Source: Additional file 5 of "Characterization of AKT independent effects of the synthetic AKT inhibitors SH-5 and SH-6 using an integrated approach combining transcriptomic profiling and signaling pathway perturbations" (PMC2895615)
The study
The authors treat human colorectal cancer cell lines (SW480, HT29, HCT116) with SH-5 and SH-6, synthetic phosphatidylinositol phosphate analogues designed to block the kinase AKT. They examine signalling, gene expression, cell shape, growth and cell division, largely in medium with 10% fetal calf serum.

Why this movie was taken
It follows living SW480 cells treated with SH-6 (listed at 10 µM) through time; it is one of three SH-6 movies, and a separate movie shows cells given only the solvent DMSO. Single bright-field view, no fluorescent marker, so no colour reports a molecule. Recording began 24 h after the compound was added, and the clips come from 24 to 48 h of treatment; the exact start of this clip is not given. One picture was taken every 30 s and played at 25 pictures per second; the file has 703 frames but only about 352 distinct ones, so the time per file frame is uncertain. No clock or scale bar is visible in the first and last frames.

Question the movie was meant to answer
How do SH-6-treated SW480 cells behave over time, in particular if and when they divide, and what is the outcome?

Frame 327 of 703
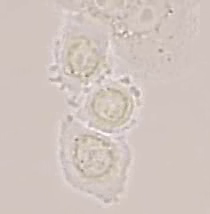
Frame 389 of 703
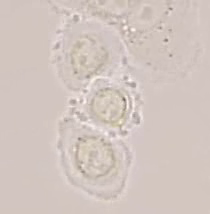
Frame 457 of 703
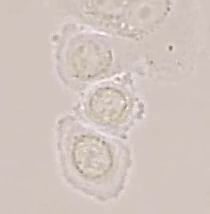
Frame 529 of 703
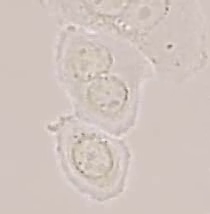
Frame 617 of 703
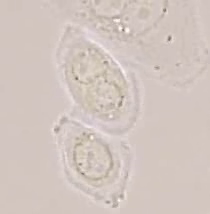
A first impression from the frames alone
The lower daughter's long-lived ring of ruffles shuts down and the cell flattens as it joins its already flat sister. Seen: the lower daughter stays compact and ringed by dark knobs from about frame 281 through frame 462, while its sister is broad and thin. By frame 482 nearly all knobs are gone, its body is flat and its margin is smooth, in the same short interval that removes the border. Inference: mixing with the sister's cytoplasm may have imposed the flat, quiet state, for example by sharing Rac/Rho regulators, adhesion components or membrane reserve, making this a natural cell-fusion experiment on edge behaviour. The reverse order is also possible: the lower daughter flattened first, and the change in tension pulled a weak bridge open. Flattening alone would also lower border contrast, so the order matters for the main conclusion.

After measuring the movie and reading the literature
Knobby cell edge calms as sister cells re-merge
In one clear case, when two daughters of a drug-treated cancer cell merged back together, the border between them began to vanish first, and over roughly the next 15 minutes the daughter that had kept a churning ring of knobs for over an hour became flat-looking and quiet.

What cannot be tested comes first. Nothing in this film marks cytoplasm, membrane, tension or height, and no drug-treated pair stays apart for comparison. The evidence is about order and timing. The clear event happened in 1 of 3 filmed fusions.

Two sisters lie side by side for almost three hours. One spreads; the other stays compact inside a ring of dark, churning knobs. Around frame 463 the bright border between them starts to go, and by 467-469 it has gone. Knobs remain obvious through 475 and are sparse by 485. Measured at a quarter, half and three quarters of each fall, border loss leads every time; rim brightness and knobs follow by about two to four minutes and edge motion by about six. Knob count alone, in a bootstrap, does not settle the order. The minute scale comes from the stamps in Figure 6C.

The fall is not ordinary flicker. Motion drops by 69%, while the biggest earlier drop in that cell was 23%, and three separate control daughters never exceeded 32%. One control daughter does calm slowly, by about 37% over the film. A bystander and empty background stay steady during the event.

Three results limit the story. The flat sister was not quiet, and her later calming is what her earlier decline predicted, so fusion gets no credit for it. The lower cell's footprint did not grow, so flattening rests on its look and fading rim. And the other fusions disagree: in S6 a compact daughter calms more slowly and partly beforehand, while in S4, which had no ring, knobs increase.

I think it likely that opening the border triggered the shutdown in this cell. How is open. Relaxation of a compact cell into a shared sheet is my first choice, narrowly; mixing of regulators from the sister is a serious rival, and her edge was briefly busier just after opening. Coincidence also stays possible, since the treated sister had quieted once without fusion. The idea that the lower cell flattened first and pulled the border open is disfavoured by the order.

The source paper reports the re-fusion and pictures it in Figure 6C, but the passages found do not mention the edge. Loss of blebs during spreading is known from single cells (PMC3728925), and late furrow regression is known (PMC3841192). What is left as new is one well-timed example linking the two. Filming several unequal treated pairs, fused and unfused, with a photoactivated dye and a tension probe would decide.

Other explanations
(a) Mixing with the sister's cytoplasm imposed her state. For: border first, minutes-scale; the lower edge ends near her level (1.5 against 2.2); her edge was briefly busier just after opening. Against: she was not quiet, only declining; no front of quieting from the border (three sectors together at 475-477; the fourth, at 463, borders the bystander); S4 shows no lasting quieting. No marker. About 25%. I withdraw my earlier argument that both edges end quieter than either parent: her fall was ordinary drift.
(b) Lower daughter relaxed first and pulled the bridge open. Against: rim, knobs and motion all trail the border at 25, 50 and 75% of their falls. A small change a minute earlier cannot be excluded. About 10%.
(c) Coincidence with late spreading. For: upper sister's edge fell by 45% near frame 345 before any fusion, so an unfused treated daughter can quiet; no unfused treated pair exists. Against: 69% here, within minutes of opening; control maxima 24-32%. About 17%.
(d) Optical loss of the border without fusion. Against: shared outer contour, nuclei stay together to 703, authors call it re-fusion. About 3%.

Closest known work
Nearest: PMC3728925 (passages read): blebs and membrane reserves are smoothed out as single MDCK II cells spread; it cites blebs vanishing 30-40 min after seeding. Same: protrusions go as the cell flattens. Differs: no fusion, no sister.
PMC2895615 (source, passages read): same fusion, no edge description.
PMC3841192 (passages read): katanin p60 loss gives furrow regression and the septum between daughters disappears within minutes; same kind of re-merging, soon after furrowing; no edge shutdown in the passages read.
PMC5823655 (passages read): bridge tension and furrow regression; no edge shutdown in the passages read. PMC5438690 (opened, no matching passage).
Left as new: the timing link in one cell between late border loss and shutdown of an established ring. Ten searches, titles and openings, open-licence papers only.

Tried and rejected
Focus, compression or splice: rejected by bystander, background and frame-difference checks. Wave of quieting from the border: not seen. Fusion-caused quieting of the sister: rejected, matches her earlier trend. Footprint growth: not found; rough texture mask. Sigmoid fits that hit bounds discarded. First S6 tracking sat off the cell and was replaced: motion 3.95 (251-301), 3.59, 3.34 (345-383), 2.24, 2.05, 2.2, 1.62 (431-460); knobs 10.2 to 3.7; one tail knob persists. S4: motion 2.21, 1.78, 1.57, 1.72, 2.42, 2.55; knobs 13 to 22; no compact ring beforehand. Controls are not flat: UL motion rose from 2.7 to 7.1, LL from 5.6 to 7.0, LR fell gradually from 8.9 to 5.6, about 37%, correcting 'a quarter at most' in my first version. Control field is untreated and has focus changes. Bootstrap zero-width border interval is overconfident; picture spacing is 1 min.

